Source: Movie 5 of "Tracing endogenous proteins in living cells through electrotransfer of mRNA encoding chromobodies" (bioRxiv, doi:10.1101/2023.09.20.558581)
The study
The authors electroporate cultured human cells with in vitro transcribed mRNA encoding chromobodies (nanobodies fused to a fluorescent protein) that bind endogenous proteins inside the cell. They test chromobodies against lamin A/C, Dnmt1 and actin, adjusting the amount of mRNA for each.

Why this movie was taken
It belongs to the actin part of the work. U2OS cells were transfected with 200 ng of mRNA encoding an actin-chromobody tagged with RFP, and live imaging began twenty-four hours after transfection. The single grey channel is taken to be the RFP signal, which reports where the chromobody is, both bound to actin and any unbound. Single panel, widefield time-lapse at 37°C and 5% CO2; 238 frames. The frame interval and total duration are not stated for this movie (the methods give a maximum of 24 h), and no clock or scale bar is visible in the frames supplied. The cell line is inferred from the order of the figure panels and movies (MRC5 for Movie 4, U2OS for Movie 5).

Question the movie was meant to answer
Where is the actin-chromobody signal in living cells, and how, if at all, do its distribution and the cells change over time?

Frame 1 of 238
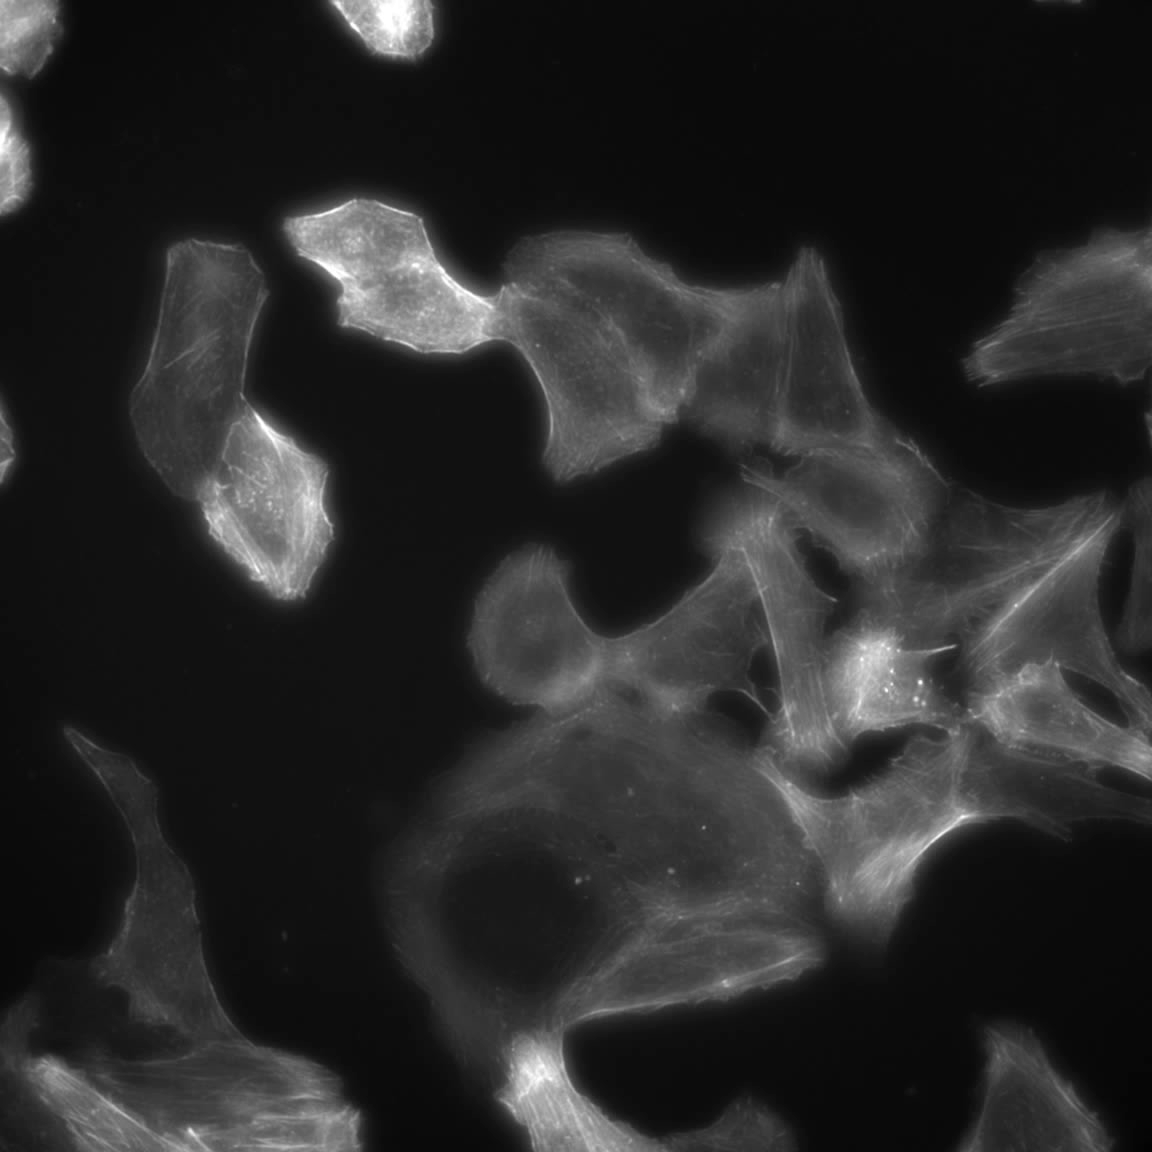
These U2OS cells, a human osteosarcoma line, crawl and hold their shape with an actin cytoskeleton that polymerises at protruding edges and, with myosin II, forms contractile stress fibres anchored at focal adhesions. Each cell has translated the electroporated mRNA into an actin nanobody fused to RFP, so the signal shows where the chromobody is: concentrated where it binds filaments, diffuse where it is unbound or on actin too fine to resolve. Because mRNA is finite and degrades, the movie can test whether the probe keeps reporting actin while cells go on moving and remodelling.

At the start, about a day after transfection, the cells are well spread and under tension. Parallel stress fibres cross many of them, and actin bundles line concave free edges strung between attachment points, the shape expected of a contractile cortex. Neighbours touch and overlap in a loose cluster, leaving open substrate to move into. Brightness differs severalfold between cells, probably from unequal mRNA uptake or translation, though thicker, less spread cells also look brighter in widefield. One compact bright cell carries round puncta, which could be actin-rich structures, vesicles or probe aggregates. A very large, flat cell shows mostly diffuse signal around a dark oval, either its nucleus or a gap. Motion cannot be judged yet.

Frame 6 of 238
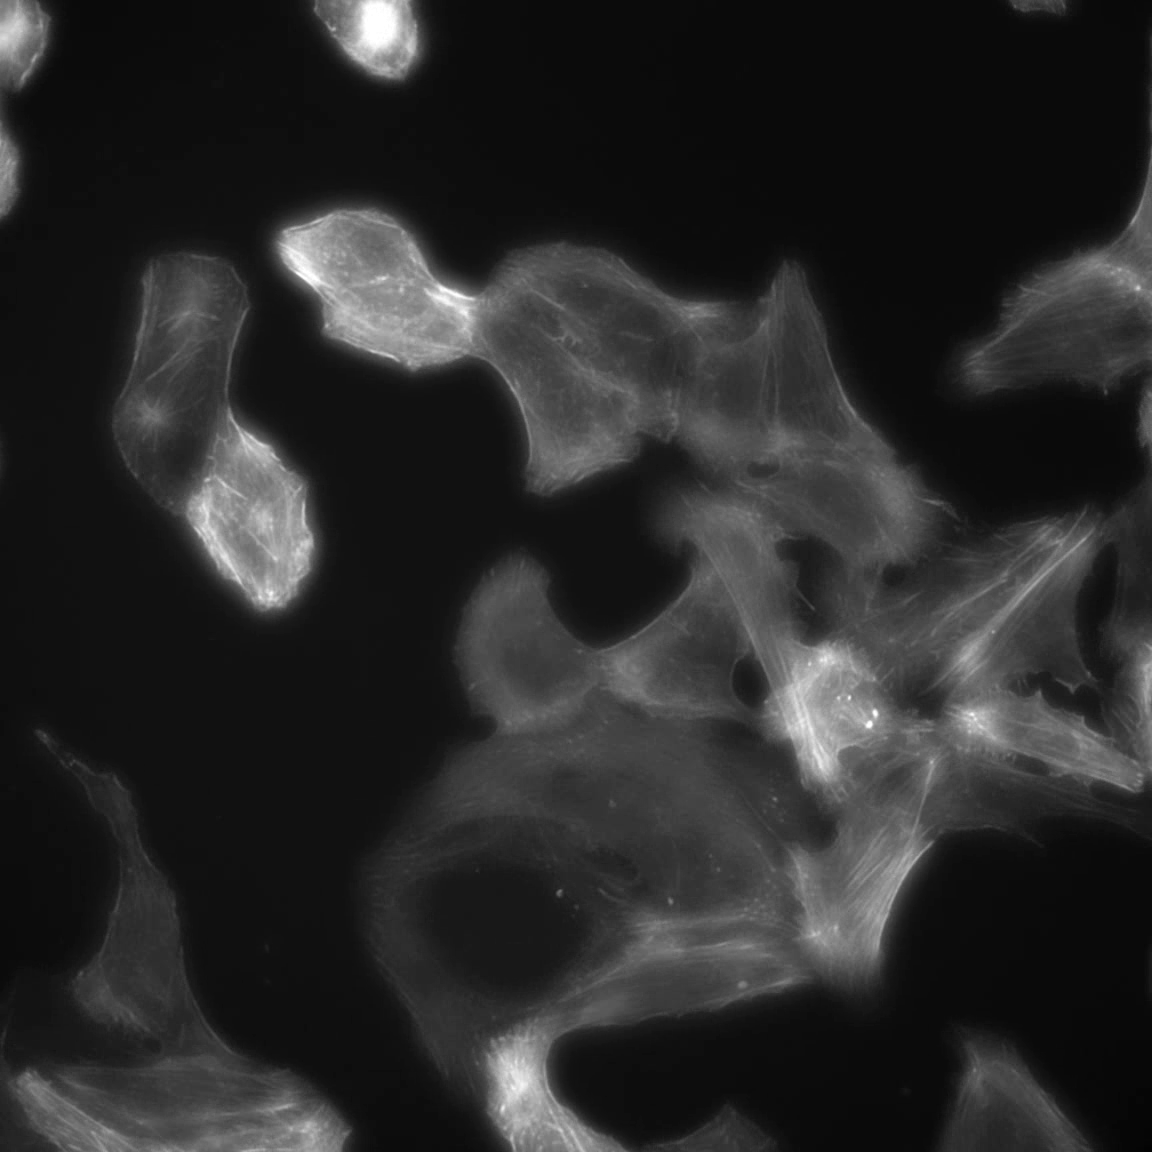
The cells are remodelling their actin and adhesions even though the cluster stays together; the whole field also drifts slightly, so only movement relative to neighbours counts. The compact, puncta-bearing cell loses its long spike, spreads toward the adjacent elongated cell and by now overlaps it, advancing with short actin spikes along its margin. Some of the extra brightness there is simply two cells summed in widefield. Its puncta travel with it on the trailing side and become fewer and larger, which favours mobile vesicles or aggregates over fixed adhesion structures.

The cell below withdraws its arm from the giant cell, and its bright edge bundle gives way to fibres running through the body. Probably adhesions at the arm let go and myosin II pulled it in, redistributing tension. In the bright cell farther up, bundles now converge on the contact with its neighbour, suggesting pulling there. The probe follows these rearrangements without visibly freezing them.

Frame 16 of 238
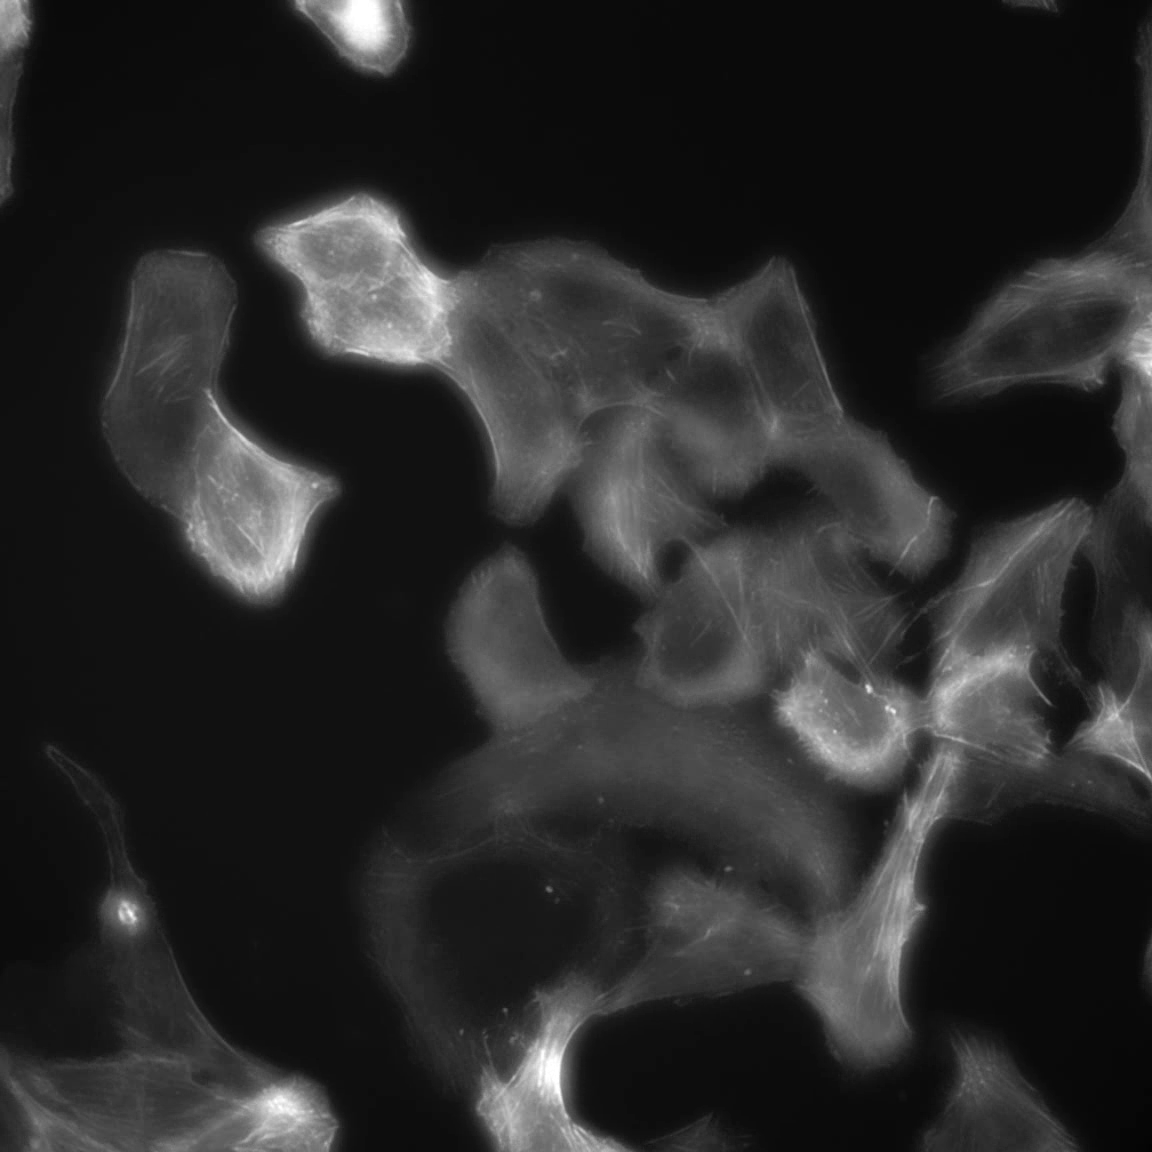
Several cells are now turning stretched, multi-anchored shapes into a broad front and a withdrawing rear. The elongated cell lying over the puncta-bearing cell first gathers its fibres into a few straight, taut bundles. Its lower end then thins to a thread and releases, and its body draws up into a curved, fibre-filled fan. Myosin II tension probably exceeded what the adhesions there could hold. The uncovered puncta-bearing cell shows a broad actin-rich rim facing the giant cell, with puncta along its opposite, trailing side. Several small puncta are still there, so their apparent merging was not a lasting trend.

The cell to its right pulls in its long arm and becomes compact, leaving fine spikes that are probably retraction fibres. Below, another cell narrows, aligns its stress fibres lengthwise and spreads its far end toward open substrate. In the thin isolated cell, a new ring-like actin-chromobody focus appears and persists; a local actin ring or a coated vesicle could explain it.

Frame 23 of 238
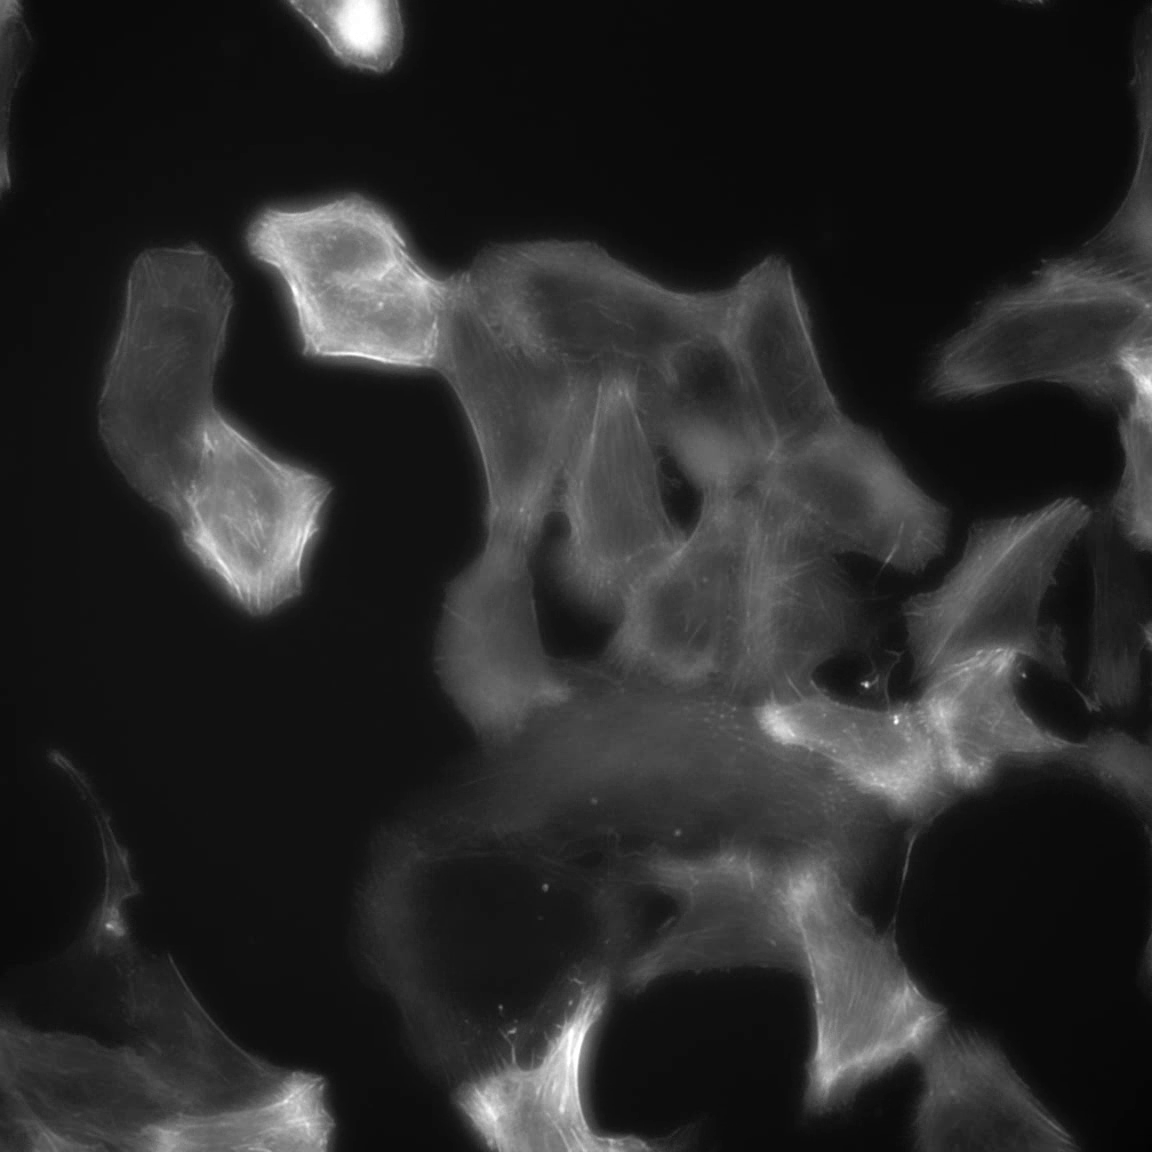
The lengthwise-aligned cell completes a release-and-respread cycle. Its narrow tail first stays stretched, then lets go abruptly, leaving a bright tip as actin-chromobody is packed into a shrinking volume. Myosin II tension probably outlasted the adhesions there. A thin retraction fibre still tethers the old site, while more slowly the body widens into a fan whose far end meets the neighbour below.

The puncta-bearing cell elongates over the giant cell and widens its contact with its right-hand neighbour. As its trailing edge withdraws, one bright punctum stays behind in the gap with fine strands. That corrects my view that the puncta simply travel with the cell: some are anchored or shed, possibly retraction-fibre swellings (migrasome-like) or debris.

The cell above the giant cell extends upward, touches the cluster and broadens that bridge. The isolated cell's ring shrinks to small foci, so it was a transient structure, though its identity remains open.

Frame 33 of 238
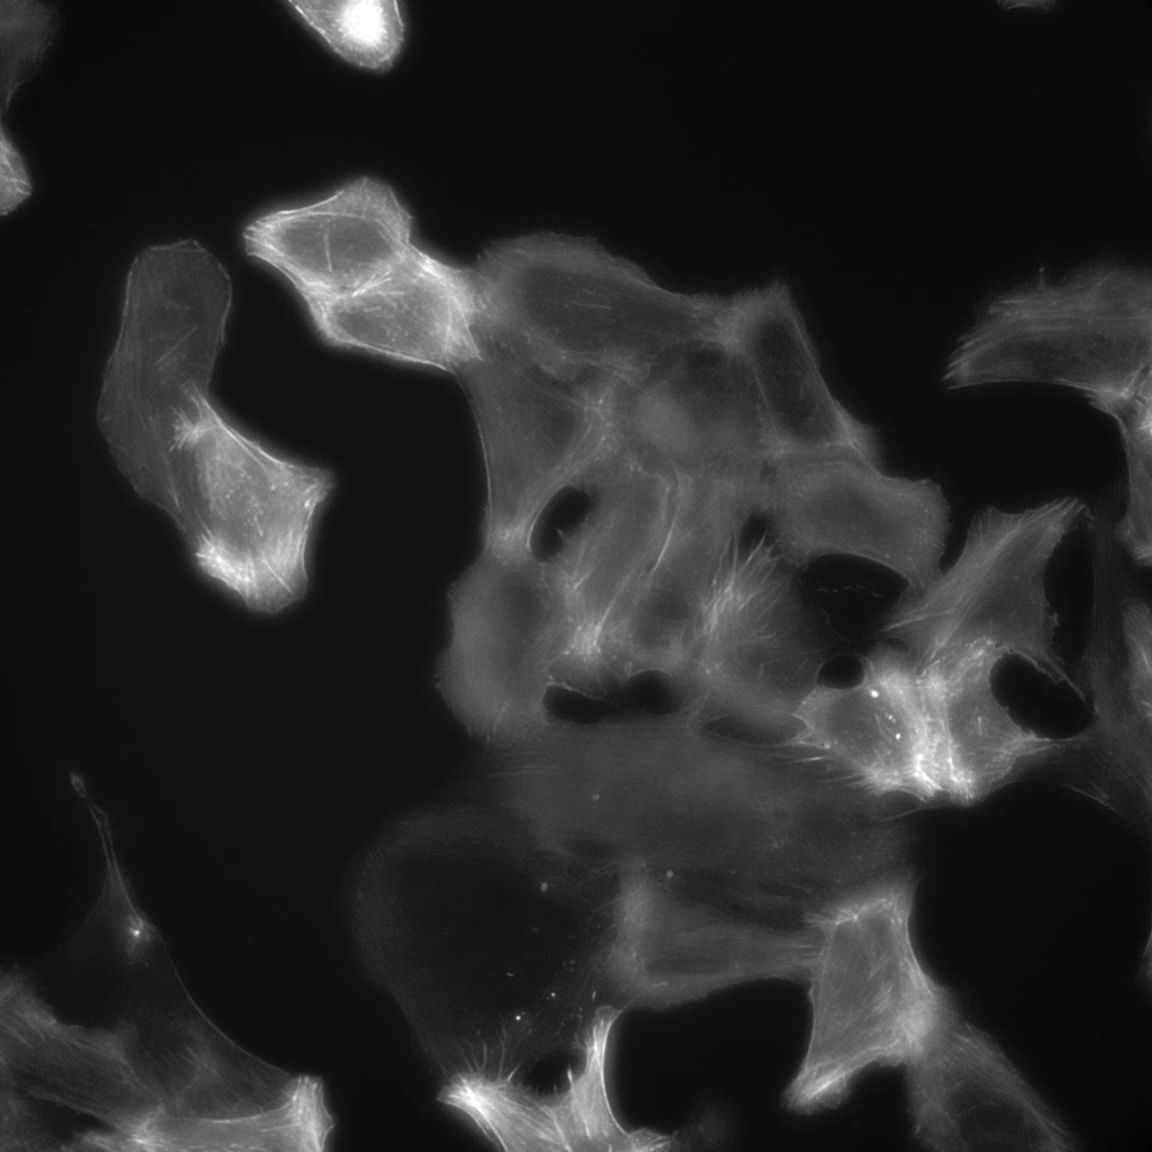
Spreading and detachment continue side by side, so the cluster rearranges internally without scattering. The puncta-bearing cell quickly withdraws the bright tip it had laid over the giant cell, leaving fine spikes that are probably retraction fibres. It then broadens, and actin-chromobody gathers into parallel bundles along its right-hand contact, consistent with tension there, though overlap adds brightness. Its upper edge advances back over the stranded punctum, so that one was not permanently left behind.

The fan-shaped cell below holds its upper corner beside its left neighbour, then abruptly releases it. Its near edge brightens as it shortens, a narrow bridge remains, and the gap opened beside the giant cell is soon covered again. Central cells likewise close one gap while new ones open along the giant cell's border; fibres sharpen across them.

Correction: the bright "cell" farther up now shows a waist and two compartments, so it is probably two apposed cells; no division was visible.

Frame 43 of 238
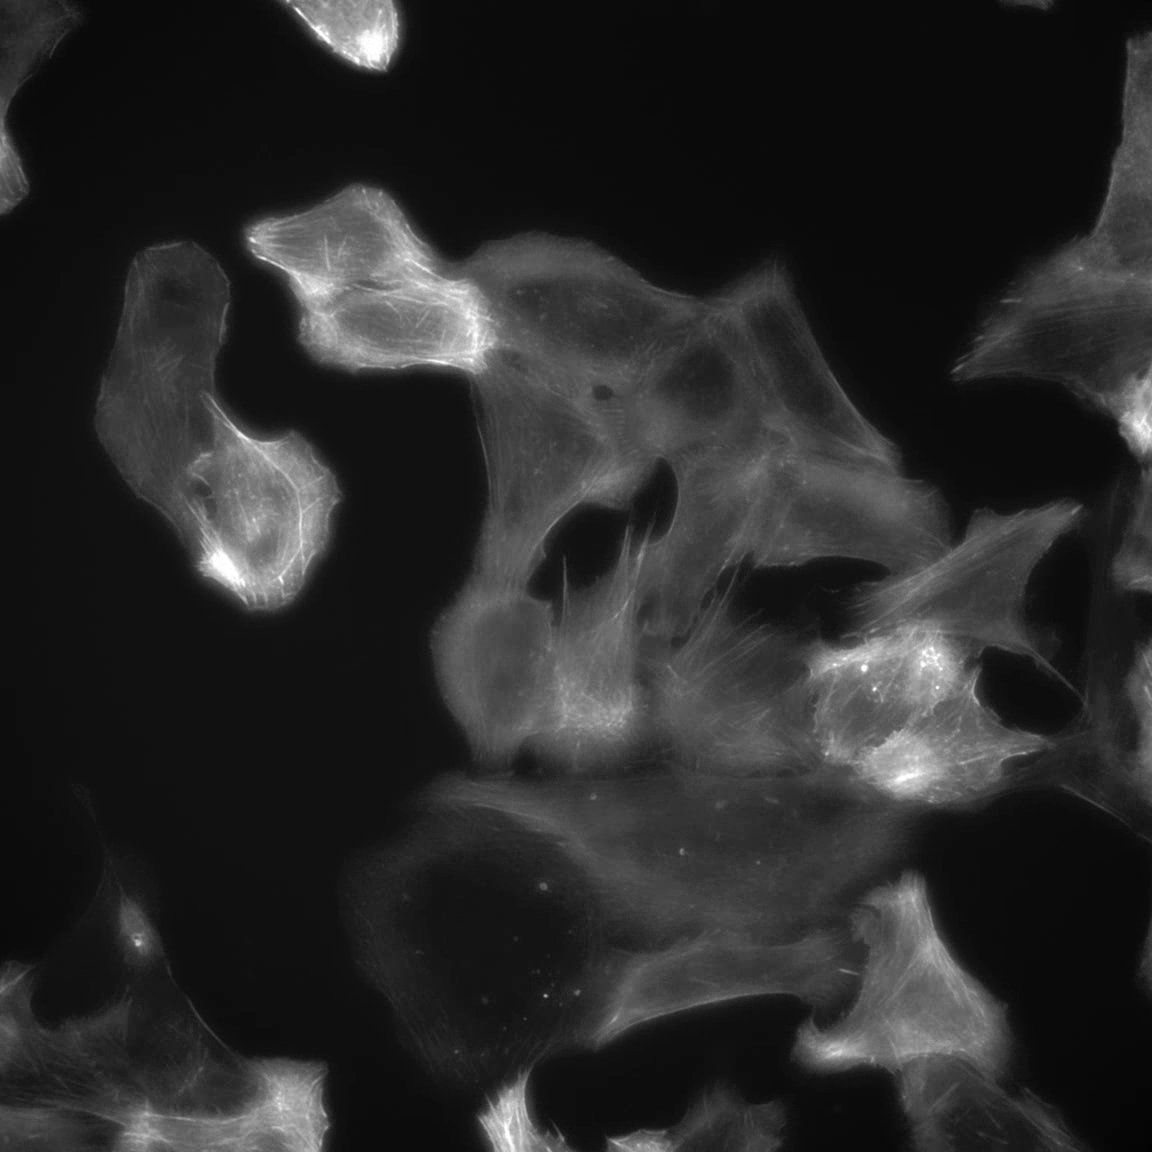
The central cells are shifting toward the giant cell by releasing on one side and spreading on the other. The fibre-rich cell first stays bridged to the giant cell by a thin thread; later its near edge fills that gap while its opposite end detaches, opening a larger hole edged by long, tapering actin spikes. These are probably stress fibres and retraction fibres still held at old adhesions as myosin II pulls the body forward.

The puncta-bearing cell draws in its spikes and rounds, then respreads. The parallel bundles at its contact give way to a mesh and a few bright patches, so that tension was probably temporary. The elongated cell beneath the giant cell loses an anchor: its upper corner collapses into a brief bright focus at frame 35, a taut edge bundle follows, and its contact with the fan-shaped cell then narrows to a short actin strand. The fan-shaped cell separately lets go of its lower corner by 38, brightens as it shortens, and pushes that corner out again.

Correction: a tapered border now separates the "giant cell" from the dark oval, so these are probably two overlapping cells, the second very dim.

